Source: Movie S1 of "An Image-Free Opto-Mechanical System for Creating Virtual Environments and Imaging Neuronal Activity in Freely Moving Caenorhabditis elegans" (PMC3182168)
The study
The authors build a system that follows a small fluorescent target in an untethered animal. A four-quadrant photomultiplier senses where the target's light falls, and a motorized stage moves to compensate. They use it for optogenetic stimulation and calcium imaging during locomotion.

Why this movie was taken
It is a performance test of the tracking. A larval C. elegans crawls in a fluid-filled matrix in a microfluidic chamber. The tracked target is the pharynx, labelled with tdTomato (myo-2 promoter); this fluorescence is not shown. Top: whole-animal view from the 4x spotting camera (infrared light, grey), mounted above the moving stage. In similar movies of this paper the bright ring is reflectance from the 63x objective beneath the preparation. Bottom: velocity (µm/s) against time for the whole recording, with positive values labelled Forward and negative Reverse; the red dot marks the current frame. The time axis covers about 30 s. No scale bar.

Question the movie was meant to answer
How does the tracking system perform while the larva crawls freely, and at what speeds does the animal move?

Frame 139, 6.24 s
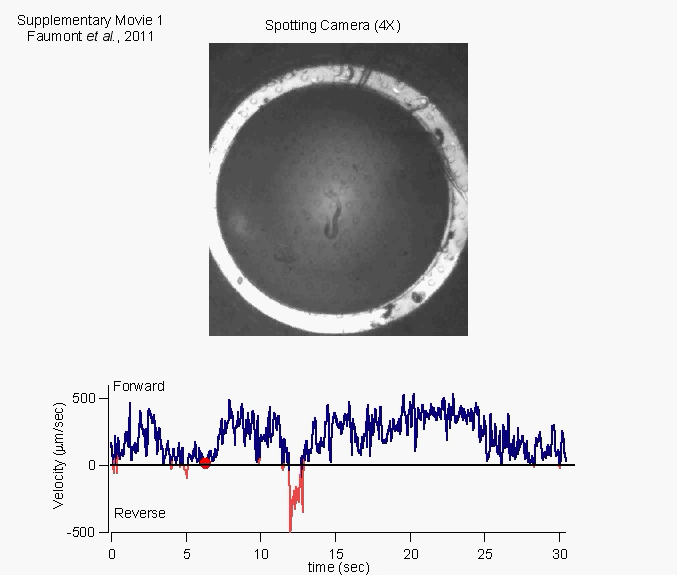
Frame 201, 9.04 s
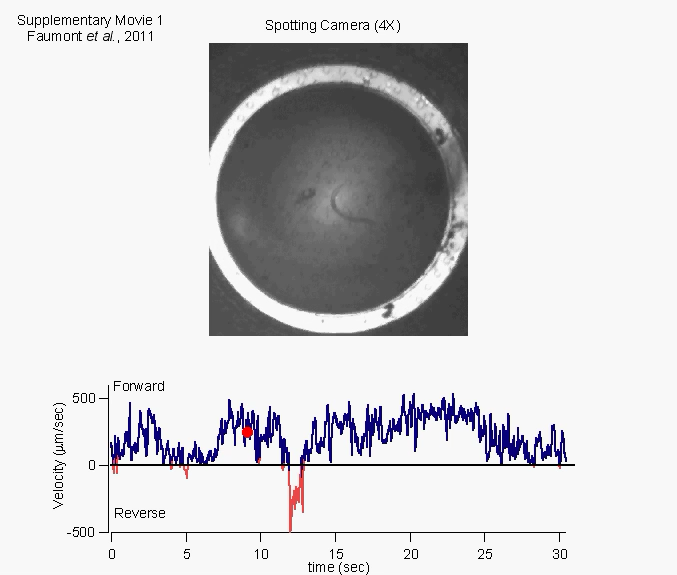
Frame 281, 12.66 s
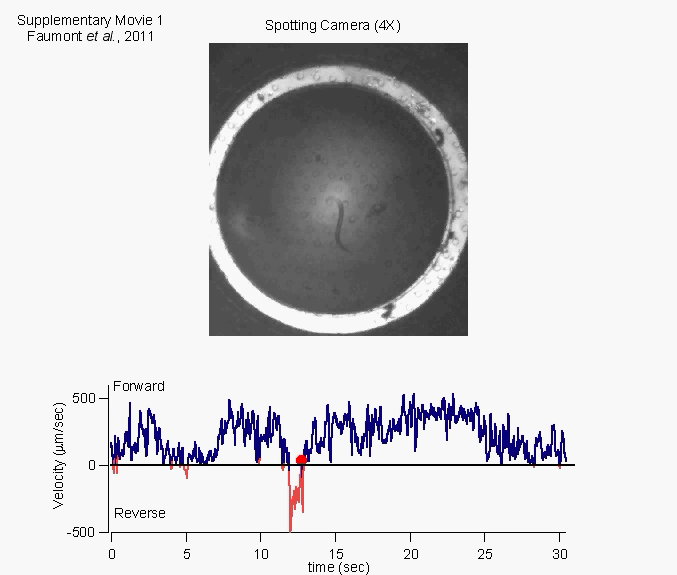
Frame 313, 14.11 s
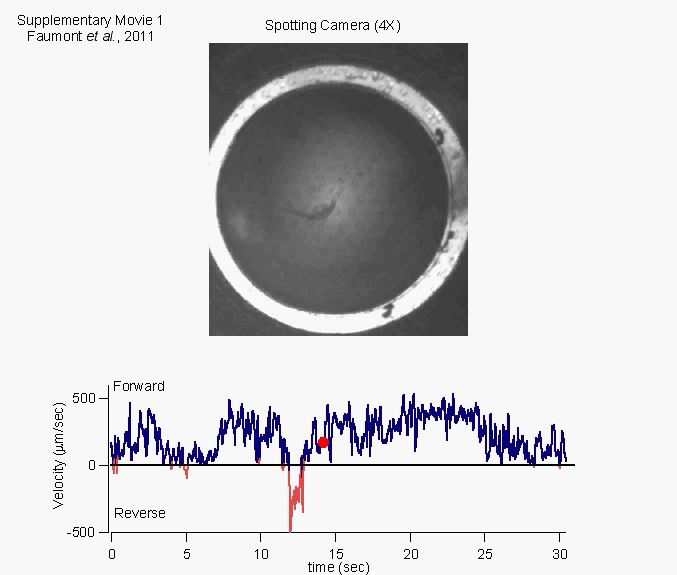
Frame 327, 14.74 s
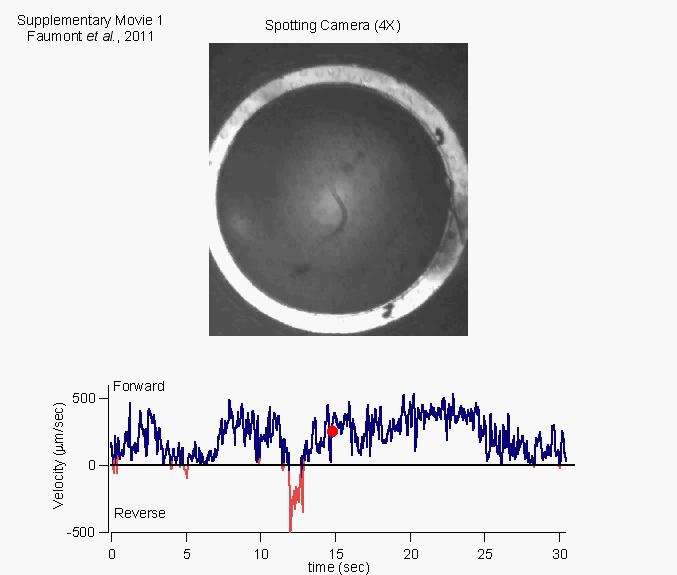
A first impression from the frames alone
Turn direction follows locomotor state: slow bouts curl to one side, the fastest run veers to the other; possible signature of the asymmetric L1 motor circuit. Seen: the fold at 3-7 s, the omega-like coil near 13 s, the turns at 15-18 s and the slow bends after 25 s all rotate the same way (the animal's left as viewed). The fastest run (19.5-24.5 s) veers the opposite way. Established: an early L1 has DB, DA and DD cord motor neurons but no dedicated ventral excitatory class, and work on juveniles suggests ventral contraction relies on diffuse cholinergic excitation gated by DD inhibition. Inference: when DB drive falls, both dorsal contraction and DD inhibition of ventral muscle should fall, leaving a ventral curl with slow progress. Strong drive could tip the balance dorsally. This would link slowing to turn side without a separate steering command. Against it: the opening turns at 0-3 s go to the other side at mixed speeds, and the 15-18 s turns keep the slow-bout side at 250-400 um/s. There is one animal, its ventral side is unknown, and a roll about the body axis would swap sides.

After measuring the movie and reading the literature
Worm's turn side not reliably tied to speed
In one crawling worm, three of four slow bouts turned left and the single fastest run drifted right, but the first slow bout was a deep right turn, so turn side is not shown to follow speed, and the proposed newborn motor circuit was not tested.

First, what is missing. The proposed cause, an asymmetric newborn (L1) motor circuit, cannot be tested here: ventral side, stage and neurons are not shown, and there is one animal. Two worms in other movies gave no significant relation between turning and speed (0 of 2), under different conditions.

The first reader proposed that this larva curls to one side when slow and veers to the other when fastest. I rebuilt its path from the moving post lattice; it agrees with the plotted speed (smoothed r=0.98). I then traced the midline.

The listed turns are real. The animal folds left by about 250 degrees at 3-7 s, coils left after a reversal near 13 s, turns left to 18 s, drifts right by 122 degrees in its fastest run and loops left after 25 s. But it opens with a slow, deep right bend, 242 degrees in 1.9 s. So 3 of 4 slow bouts go left, and the right veer is one run.

The numbers are mixed. From 3 s on, turning and speed are related in the midline (rho -0.58, p<0.01), and ten of ten 2-s blocks below 300 um/s go left while three of three above go right. The path alone gives p 0.11. Over the whole movie the relation is within chance (-0.40, p 0.18), as it is without the fastest run (-0.27, p 0.43). The left turn at 15-18 s happens at 271 um/s.

Stage is unresolved. By the velocity axis the worm is 0.18-0.20 mm, which allows a hatchling. By the objective ring, calibrated in S3 and S4 and assumed the same in S1, it is about 0.5 mm. The two scales conflict 2.9-fold. The pale front zone, 23% of the midline, leans older, but only against remembered proportions.

The likeliest account is ordinary foraging: a reversal and omega turn, perhaps a delta turn, and runs whose curving lasts several seconds. Which side is ventral is inferred. Tight coils probably slow the tracked pharynx themselves. A body roll near 3 s could rescue a rule but could not be seen.

State-linked turning bias is already described in adults (PMC11317559); only a possible larval example is left. The source passages and the two figures I viewed do not report it. Real turns, unproven rule, untested mechanism: low interest.

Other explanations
1) L1 asymmetric circuit sets turn side: about 6%. Not testable: no neuron, ventral side or stage is shown. Against: slow deep right turn at 0-1.9 s. Stage is unresolved. For L1: the plotted velocity gives 2.55 um/px, so 70 px median length = 0.18 mm and the 95th percentile of 78 px = 0.20 mm, the hatchling size given in PMC10939432. For an older larva: the objective ring, about 1.65-1.77 mm inside by the S3 and S4 scale bars (S3 width read off the picture), spans 232-236 px in S1, giving about 7.3 um/px and 0.5 mm. This assumes the same objective in S1. The two scales conflict 2.9-fold. The pale front zone, about 23% of the midline, leans older, but only against recalled proportions.
2) State-linked dorsoventral bias as in adults: about 14%. For: left below 300 um/s and right above, from 3 s. Against: the opening turn; one fast run; n=1.
3) Body roll near 3 s hiding a true rule: about 8%. For: would reconcile the opening bend. Against: no roll seen, but none could be detected.
4) Posts, debris or other worms steering the path: about 10%, overlapping with the best explanation; other worms or debris are near at about 2, 13-14 and 19-26 s.

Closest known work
Nearest: PMC11317559 (Costa 2024, opened at passages): in 12 young adults on agar, runs split into two fast and two slower states, the slow ones dorsally or ventrally biased; fast wide runs are straighter, fast narrow runs curve ventrally. Same: turn bias differs between locomotor states. Differs: adults, ventral side known. Left as new: only a possible larval example, n=1, ventral side unknown.
PMC5030097 (Broekmans 2016, opened at passages): omega turns reorient ventrally, delta turns over-turn through the ventral side. Resembles the coil at 13 s and fold at 3-7 s.
PMC7014571 (Kaplan 2020, opened at passages): SMDV/SMDD activity goes with ventral/dorsal post-reversal turns, a separate steering route.
PMC10939432 (opened at passages): young L1 make adult-like postures but coordinate poorly; no speed-side rule in the passages found.
PMC9643663 (Lu 2022, juvenile circuit): not in the open collection; known only by title.

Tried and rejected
Nearest-end head assignment (7 frames flipped, fixed by continuity). Automatic heading at 13-13.4 s took the wrong branch; corrected by hand. A scale bar first measured as 28 px was redone. A graded speed-turn relation: not significant without the fastest run. Stage from the velocity axis or from the ring alone: neither accepted, they disagree 2.9-fold. My earlier wording that the worm is shorter than a hatchling was withdrawn: the longest traces reach 0.20 mm on the velocity scale. Repeated frames excluded.

